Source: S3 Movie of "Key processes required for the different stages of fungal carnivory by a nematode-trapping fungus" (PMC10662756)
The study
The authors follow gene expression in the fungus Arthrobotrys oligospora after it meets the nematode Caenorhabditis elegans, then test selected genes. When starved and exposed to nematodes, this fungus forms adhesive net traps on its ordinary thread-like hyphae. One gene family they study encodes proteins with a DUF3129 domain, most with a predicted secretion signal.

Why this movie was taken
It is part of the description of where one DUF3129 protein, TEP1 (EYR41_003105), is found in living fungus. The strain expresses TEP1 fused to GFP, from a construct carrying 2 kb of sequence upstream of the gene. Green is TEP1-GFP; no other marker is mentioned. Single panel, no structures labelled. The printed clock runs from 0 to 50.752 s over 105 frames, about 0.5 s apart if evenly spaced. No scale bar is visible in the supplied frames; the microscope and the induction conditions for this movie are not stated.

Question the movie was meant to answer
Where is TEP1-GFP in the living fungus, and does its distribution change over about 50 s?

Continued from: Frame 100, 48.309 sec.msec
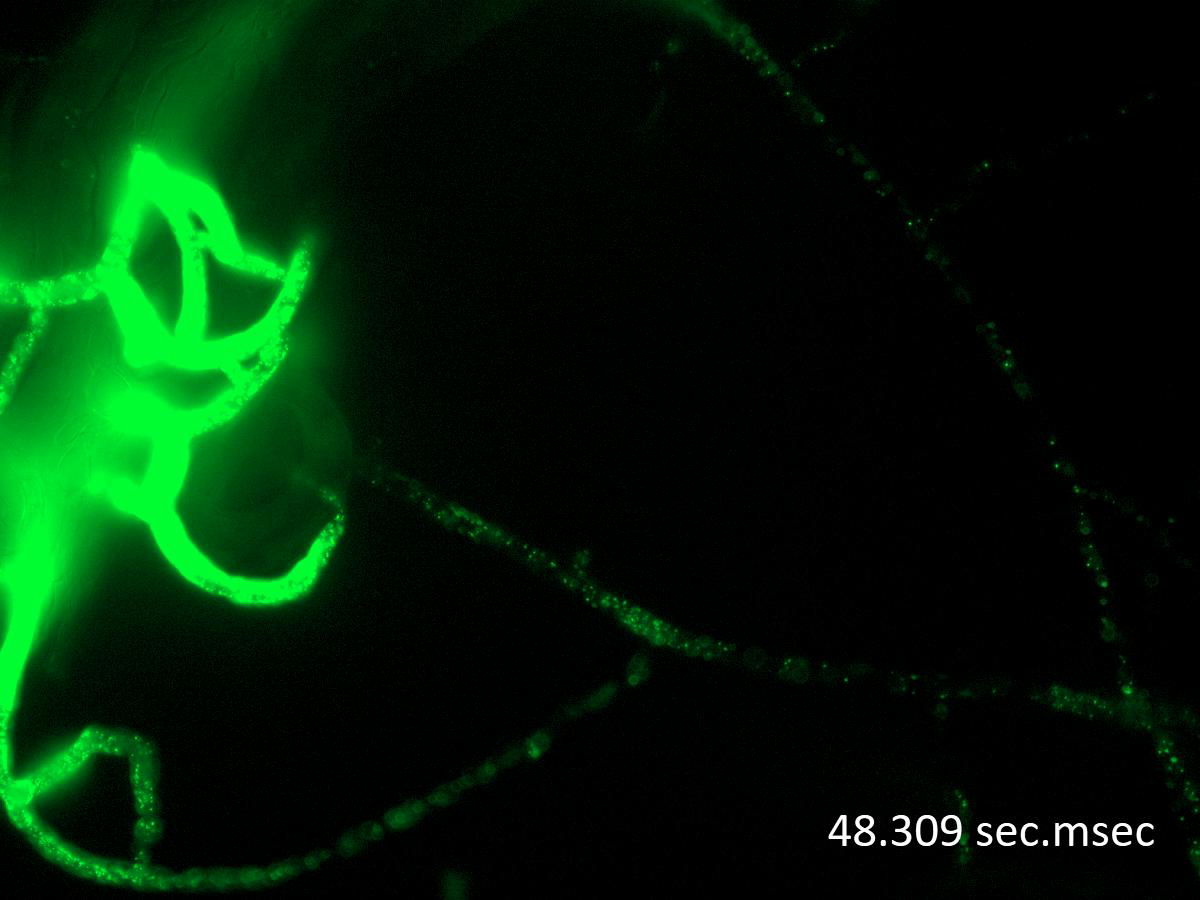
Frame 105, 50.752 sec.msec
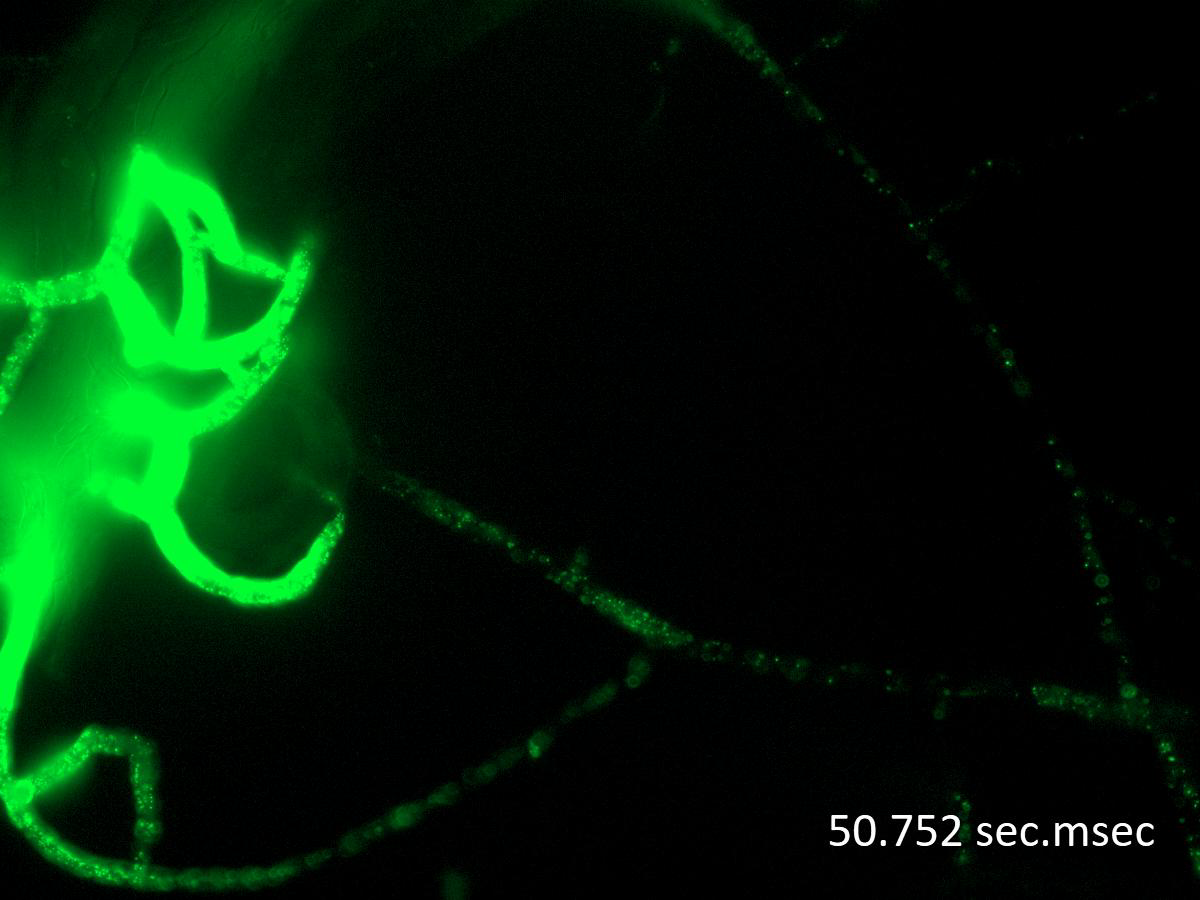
The hypha leading to the traps keeps flowing trapward, slowly and without a pause. The dense group's brightest part, a small punctum well behind it and the leading edge of the dense stretch near the distant junction each advance about half a hyphal width or slightly more in 2.4 seconds. Such similar shifts in separated places favour one stream through this hypha, probably pressure-driven, with motors possibly moving single puncta within it.

Large round bodies behind the group, however, hardly shift while that punctum moves. Big vacuole-like bodies may fill much of the hypha and catch, while small ones slip past. The curved hypha's bodies again stay put.

Over the whole movie, TEP1-GFP compartments stream along one hypha toward the traps, while the trap enrichment itself shows no visible change. Where the traps are not saturated, as in the thick cell entering the upper loops and part of their outer arm, puncta rearranged locally without net travel. Saturation still hides traffic inside much of the traps, and neither delivery into them nor secretion has been seen.

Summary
Arthrobotrys oligospora builds looped adhesive traps on a network of thin hyphae, and here both the traps and the network are already in place. Trap cells hold far more TEP1-GFP than distant hyphae, where it sits in small puncta and larger round bodies. These are probably secretory or endosomal vesicles and vacuoles, but no organelle is marked.

From 0 to 50.8 s, the hypha leading toward the traps streams trapward along its visible length, beyond the fork as well as before it. A dense group of compartments travels from a side branch to past the fork, about twelve hyphal widths. The pace is uneven but never clearly stops: it falls by about half over the first 24 s, rises between 24 and 31 s, and is slow again afterwards. Of the puncta that can be followed moving, about nine in ten go trapward, and the group stays fairly compact. Both favour pressure-driven flow, with motors possibly moving single puncta. Large bodies sometimes lag, perhaps wedged in the hypha. The neighbouring curved hypha and the long crossing hypha mostly keep their bodies in place. Focus shifts between 24 and 42 s expose other depths but interrupt tracking. The traps keep their shape and strong signal.

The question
Partly. TEP1-GFP is strongest in trap cells and punctate in hyphae, clearly so at 0, 23.876 and 50.752 s. Its distribution changes locally: compartments travel along one hypha toward the traps, as those same frames show, while the trap-to-hypha contrast shows no visible change. The less saturated trap parts also carry puncta, such as the small loop's arm and the tip of the upper loops. In the thick cell entering the upper loops and in their outer arm, puncta change places within seconds, as between 0 and 11.702 s, without a shared direction, so some trap contents are mobile. Saturation hides the rest, so cytoplasm, vesicles, plasma membrane and wall cannot be separated. Neither secretion nor delivery into traps was seen. Differences between focal depths are not redistribution, and ring shapes cannot be taken as vacuole membranes, because one small body alternated between ring and point while its neighbours stayed in focus.

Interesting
1. One hypha streams at an uneven pace while the hypha joining it at the fork stays nearly still. A closed septum or balanced pressure could separate them. I am confident of the movement and its direction, but not of its cause. Label septa and Woronin bodies, track an inert cytoplasmic particle, and compare osmotic shifts with microtubule or actin inhibitors.

2. Adjoining hyphae differ in compartments: crowded round bodies in the curved hypha, many small puncta in the streaming one. This could reflect age or vacuolar turnover of TEP1-GFP. The difference is fairly clear, the identity uncertain. Use vacuole and endocytic dyes and a GFP-cleavage blot.

3. TEP1-GFP rises along the curved hypha toward the small loop, and trap puncta surround small dark gaps. Trap-specific expression may extend into neighbouring cells, and organelles may exclude the protein. I am moderately sure of the pattern, though trap thickness and glare contribute. Compare free GFP driven by the same promoter, using low-exposure confocal imaging with wall and organelle stains.

